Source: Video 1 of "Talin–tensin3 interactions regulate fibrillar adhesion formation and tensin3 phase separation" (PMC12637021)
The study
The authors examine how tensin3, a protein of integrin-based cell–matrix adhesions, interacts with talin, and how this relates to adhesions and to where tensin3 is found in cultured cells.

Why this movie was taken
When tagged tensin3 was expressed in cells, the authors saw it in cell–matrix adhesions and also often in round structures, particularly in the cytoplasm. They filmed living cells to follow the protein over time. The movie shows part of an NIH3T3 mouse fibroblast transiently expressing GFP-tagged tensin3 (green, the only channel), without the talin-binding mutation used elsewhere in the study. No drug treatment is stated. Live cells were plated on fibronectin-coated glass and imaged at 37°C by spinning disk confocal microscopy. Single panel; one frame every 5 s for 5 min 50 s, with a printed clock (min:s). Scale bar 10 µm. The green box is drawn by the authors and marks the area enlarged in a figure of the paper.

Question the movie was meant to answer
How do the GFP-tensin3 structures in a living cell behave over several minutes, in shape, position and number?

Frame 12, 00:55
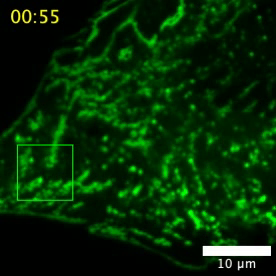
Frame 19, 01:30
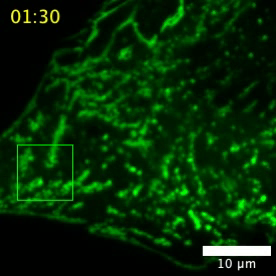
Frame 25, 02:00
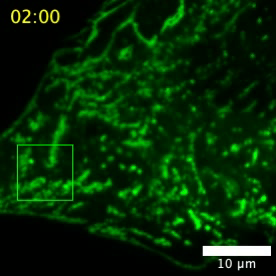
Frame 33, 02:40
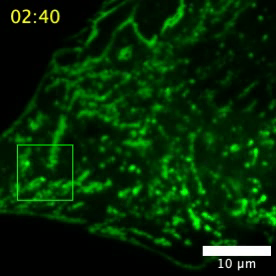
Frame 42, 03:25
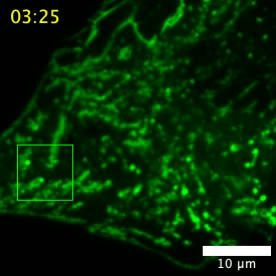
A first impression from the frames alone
A compact tensin3 body sits on an adhesion tip for over four minutes, then leaves while the adhesion stays. Seen: signal at the tip sharpens into a compact spot by about 00:40, holds its place, and departs at 05:15-05:25. The tip loses that signal and the rest of the adhesion persists. Inference: the tip either captured a body or grew one from adhesion tensin3 and released it. Growth at the tip would make adhesions a source of cytoplasmic bodies without the whole adhesion disassembling. The spot sharpened in place with no clearly seen arrival, which leaves local formation open; a body arriving from above the focal plane would look the same.

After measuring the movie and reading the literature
Tensin3 droplet leaves the tip of an adhesion
In one event in one cell, a small round tensin3 body sits at the end of a cell-matrix adhesion for over four minutes, then pulls off and travels to a neighbouring adhesion while most of the old adhesion stays; the authors show this same event in their figure and describe it as release of a condensate.

What cannot be settled comes first. Whether the adhesion made this body needs photoconverted tensin3, z-stacks or a second adhesion marker. The movie has one colour and one plane, and everything below rests on one event in one cell.

Adhesions hold scaffold proteins that can also gather into round, liquid-like bodies in the cytoplasm. Did one tensin3 body sit on an adhesion tip and leave it?

Yes. The end of the lower adhesion, bright and elongated at first, rounds up in frames 7-10 and is compact by frame 11, with no arriving body seen. It holds position within about 0.1 µm per axis, except for a dim, shifted moment at frames 25-26 that leaves some doubt about continuity. It is clear of the tip at frame 66 (05:25) and joins small bodies beside the upper adhesion by frames 69-71. The tip loses 40% of its signal; the shaft survives at about nine tenths. Drift and bleaching are too small to explain this. A cell-wide search for sudden loss recovers the event and finds no other loss above 50% covering 5 px or more.

Origin is much less certain. Tip signal rose by at most 8% while the shape rounded, which suits rearrangement of tensin3 already there. Against this, a free neighbouring body settles on the left adhesion for about three minutes and leaves, so parking does not require local formation. Sudden gains across the cell are about as common as losses (25 against 30 patches). The body also looks dimmer in transit than when parked. I therefore put local formation at about 50% and capture at about 40%. In Video 2 I saw a docking-like approach but no established release.

The paper settles novelty. Fig. 6 F follows this very body with arrows, and text and legend say condensates form at adhesion sites and are released. Figs. 7, 8 and S4 give stills supporting membraneless bodies near and above the adhesion plane, but no second release. p130Cas droplets were already filmed leaving and rejoining adhesions in NIH3T3 cells, and tensin1 condensates forming as adhesions disassemble.

The first reader rediscovered what the movie was chosen to show. What remains is small: a parking time, survival of the shaft, and one docking neighbour, which together mean that 'derived from' is not proved by this movie alone.

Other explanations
1. Capture and later release of a pre-existing body, about 40% (includes a body resting just above the adhesion). For: 1 neighbouring body, free at frame 1, crosses about 2 µm, lies on the left adhesion from about frame 14 to 52 and leaves; docking-like approach in Video 2. Fig. S4 A shows spheres in both a lower plane and one 0.6 µm higher. Against: no arrival at the lower tip seen.
2. Membrane vesicle or integrin endosome, under 10%. Against: Fig. S4 B-C shows spheres largely apart from EEA1, LAMP1, active beta1 integrin and WGA; Fig. 7 E shows the same in one HFF profile. Not tested on this body.
3. Drift, focus or compression, under 3%: neighbours steady, registration flat.

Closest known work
Nearest opened besides the source: PMC12201949. p130Cas droplets emerge from focal adhesions in live NIH3T3 cells, move into the cytoplasm, fuse and sometimes merge back (Videos 1-3); paxillin and FAK co-emerge. Same behaviour, different protein.
PMC12637021 (source, opened): same event, same cell, same claim.
PMC13396368 (opened): tensin1 condensates form during focal adhesion disassembly; those near adhesions hardly move. Different tensin.
PMC9462884 (search result only): tensin3-talin and fibrillar adhesions.
Lee et al. 2023 (tensin1) known only through citations.
Left as new: only the measured parking time, shaft survival, and a body docking beside it, in one cell.

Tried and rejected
Two tracking searches for park-then-leave bodies missed the known event, so their counts are not used. The step-down search recovered it and the parked neighbour, but its other patches were only partly inspected and 30 forward v 25 reversed gives no clear excess of losses. The neighbour's automatic track is lost at frames 54-57 and after 69; its path there is from images. Body intensity (about 3,000-3,800 late in parking, 2,200-2,300 in transit, 2,700-3,600 after joining others) was rejected as a mass balance: some display values saturate and background and focus differ. The fall in transit does not support a simple intact transfer of all tip signal.

